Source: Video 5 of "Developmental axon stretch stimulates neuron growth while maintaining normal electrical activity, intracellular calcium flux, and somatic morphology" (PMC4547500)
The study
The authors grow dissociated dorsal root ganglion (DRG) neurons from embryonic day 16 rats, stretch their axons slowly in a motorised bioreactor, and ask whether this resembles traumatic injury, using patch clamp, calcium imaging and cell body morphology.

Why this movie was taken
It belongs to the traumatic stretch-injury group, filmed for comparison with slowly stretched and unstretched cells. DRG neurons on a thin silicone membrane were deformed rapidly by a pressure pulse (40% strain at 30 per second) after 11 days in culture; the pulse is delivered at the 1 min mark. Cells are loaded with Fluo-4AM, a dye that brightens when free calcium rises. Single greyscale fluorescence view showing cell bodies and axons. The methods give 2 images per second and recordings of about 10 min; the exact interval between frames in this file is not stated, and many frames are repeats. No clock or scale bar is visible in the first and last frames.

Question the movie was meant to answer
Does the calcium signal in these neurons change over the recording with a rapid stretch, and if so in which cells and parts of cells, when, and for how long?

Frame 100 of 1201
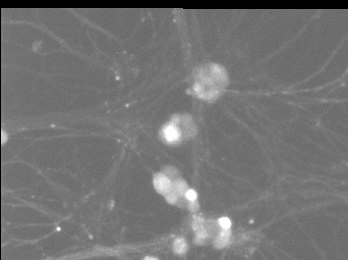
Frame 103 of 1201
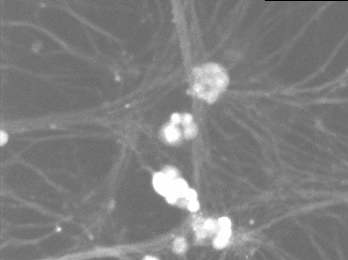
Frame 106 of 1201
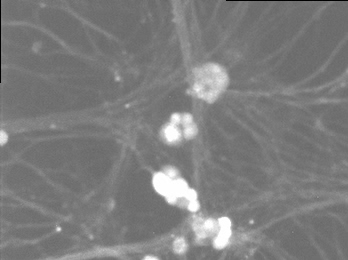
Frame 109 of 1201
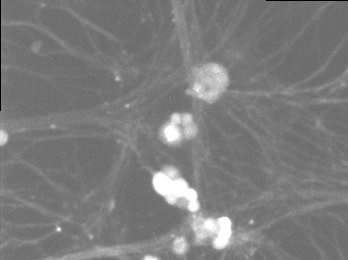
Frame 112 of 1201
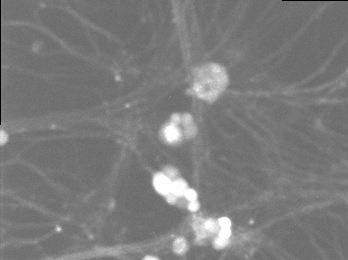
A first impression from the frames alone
Field-wide calcium rise at the presumed stretch, with axons clearing faster than the heavily loaded somata. Seen: between frames 100 and 103 Fluo-4 rises in separate clumps and in axon bundles together, as the field is displaced. Bundles lose more than half the rise by about frames 112 to 115, while the core of the elongated clump is still saturated. Established: stretched rat DRG axons at a similar strain and rate show calcium entry. Inference: a brief shared influx stops and is cleared, faster in thin compartments with little volume per membrane area. A lasting membrane tear would not allow this recovery. Saturation may hide earlier recovery in somata, and refocusing adds to the axon change.

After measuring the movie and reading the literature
Stretch flash is real; faster axons unproven
A rapid stretch makes calcium jump at once in nearly every readable nerve cell body and in most nerve fibre bundles, but the striking slow recovery of the brightest cell bodies is mostly picture clipping, and whether fibres recover slightly faster depends on how the background is removed.

The tests that would settle this finding, an unsaturated recording, a calcium-insensitive dye, calcium-free medium and a permeability dye, are not available here. There is one movie and one injury event.

The rise itself is clear. Between frames 100 and 103 the field brightens in a single sampled step. Fifteen of 16 readable cell bodies respond; one dim body does not, and two more were already clipped. Seven of 12 axon strips brighten, two stay flat and three dim, probably through defocus. Matching one cell's later spikes to Fig 7C gives about 0.5 s per file frame.

The claimed difference in recovery was seen against somata clipped at 255. Six somata with nearly all pixels clipped at the peak appear to take 6 to 43.5 s to halve, but artificially clipping an unclipped soma produces the same flat top. Nine somata with unclipped pixels halve in 3 to 6 s, as do seven bundles; fitted medians are 4.21 and 3.77 s, with an uncertainty interval that includes zero. So the visible gap is mostly clipping.

That does not prove equal clearance. When the common background is subtracted, bundles become about 1 s faster. This supports the first reader's order. However, the subtracted background is about as large as the bundle signal and fades more slowly, so the subtraction could create the difference. Focus is also poor exactly from 103 to 112; dropping frame 112 or blurring all frames changes bundle times little. The paper's own trace of one strongly responding cell also stays high for about 7 s, so some heavily loaded somata may be slow, while others re-fire. One fully clipped soma in the same clump recovers by 6 s, which argues for differences between cells.

Bundles keep more of their rise after the fast phase than somata do: 0.18-0.30 against 0.03-0.12 before background subtraction. One of seven reverses after subtraction, and background haze keeps a similar share.

The mechanism, a brief influx cleared faster in thin compartments, is untested. Recovery does not exclude brief tearing that reseals. A later paper from this laboratory found that the axonal rise at this strain and rate needs external calcium, and that lidocaine blocked the influx; applying this to the present field is inference.

The source paper already shows the shared rise, somatic decay, axonal brightening and persistence. Slow stretch shows no field-wide flash, but moving cells weaken that control. What remains new is a small, background-dependent difference that I cannot confirm.

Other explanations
(1) Bundles really clear modestly faster, by about 1 s: about 0.35. For: background-subtracted and flank-subtracted fits. Against: raw fits overlap; the subtracted background is comparable to the bundle signal and decays more slowly (tau about 12 file frames), so subtraction can shorten bundle tau artificially; defocus covers the fast phase. Surface-to-volume as its cause: untested, about 0.15.
(2) Strongly responding somata are slow as individual cells: about 0.5. For: Fig 7C cell 1; low_209_224 decays over about 100 frames and el_top and el_mid re-fire. Against: el_172_198, fully clipped at 103 in the same clump, halves by 6 s. High-affinity dye near its ceiling would also delay the apparent fall.
(3) Bundle rise only refocusing: about 0.1. For: focus loss at 103-112 and 3 dimming strips. Against: tau nearly unchanged after blur and after dropping 112; Fig S1 shows axons brightening.
(4) Stray light: contributes. The cell-free background rises 6.8 levels; blurring lengthened el_low from 4.06 to 7.67 s, showing light from clipped neighbours mixes in.
(5) Lasting tear excluded by recovery: undecided; no permeability dye, and residual offsets remain.

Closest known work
PMC4547500 (source, opened): same movie; reports shared rise, somatic decay, raised baseline and axonal brightening; no compartment comparison found.
PMC10090399 (opened in passages), nearest other paper: same laboratory, DRG axons, 40% strain at 30 per s, Fluo-4, mean rise to 1.72 F/F0 (n=44), 0.89 without calcium; lidocaine blocked the injury-related influx. Same: stretch-evoked axonal rise. Differs: axons only, images every 2 s. Left as new: only an unproven difference in axon and soma recovery.
PMC9795003 and PMC6664352 (search openings only): compartment differences in calcium signals in other neurons, without stretch in the text shown.

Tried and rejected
My first submission called the compartment difference refuted; a check showed it is background-dependent, so that is withdrawn. Halo around the saturated clump as a proxy for hidden decay: too weak and noisy. Thin strips rt_up, UL1, R2 dim at 103 and were not fitted, so the 7 fitted bundles are selected for having risen. Flank subtraction failed on rt_low and was too noisy on rt_axon. Unclipped pixels of partly clipped somata lie at cell edges and may include neighbours' light. Video 2 fixed ROIs were dominated by movement. Calcium-free, channel-block, permeability and calcium-insensitive-dye tests cannot be run on this movie.

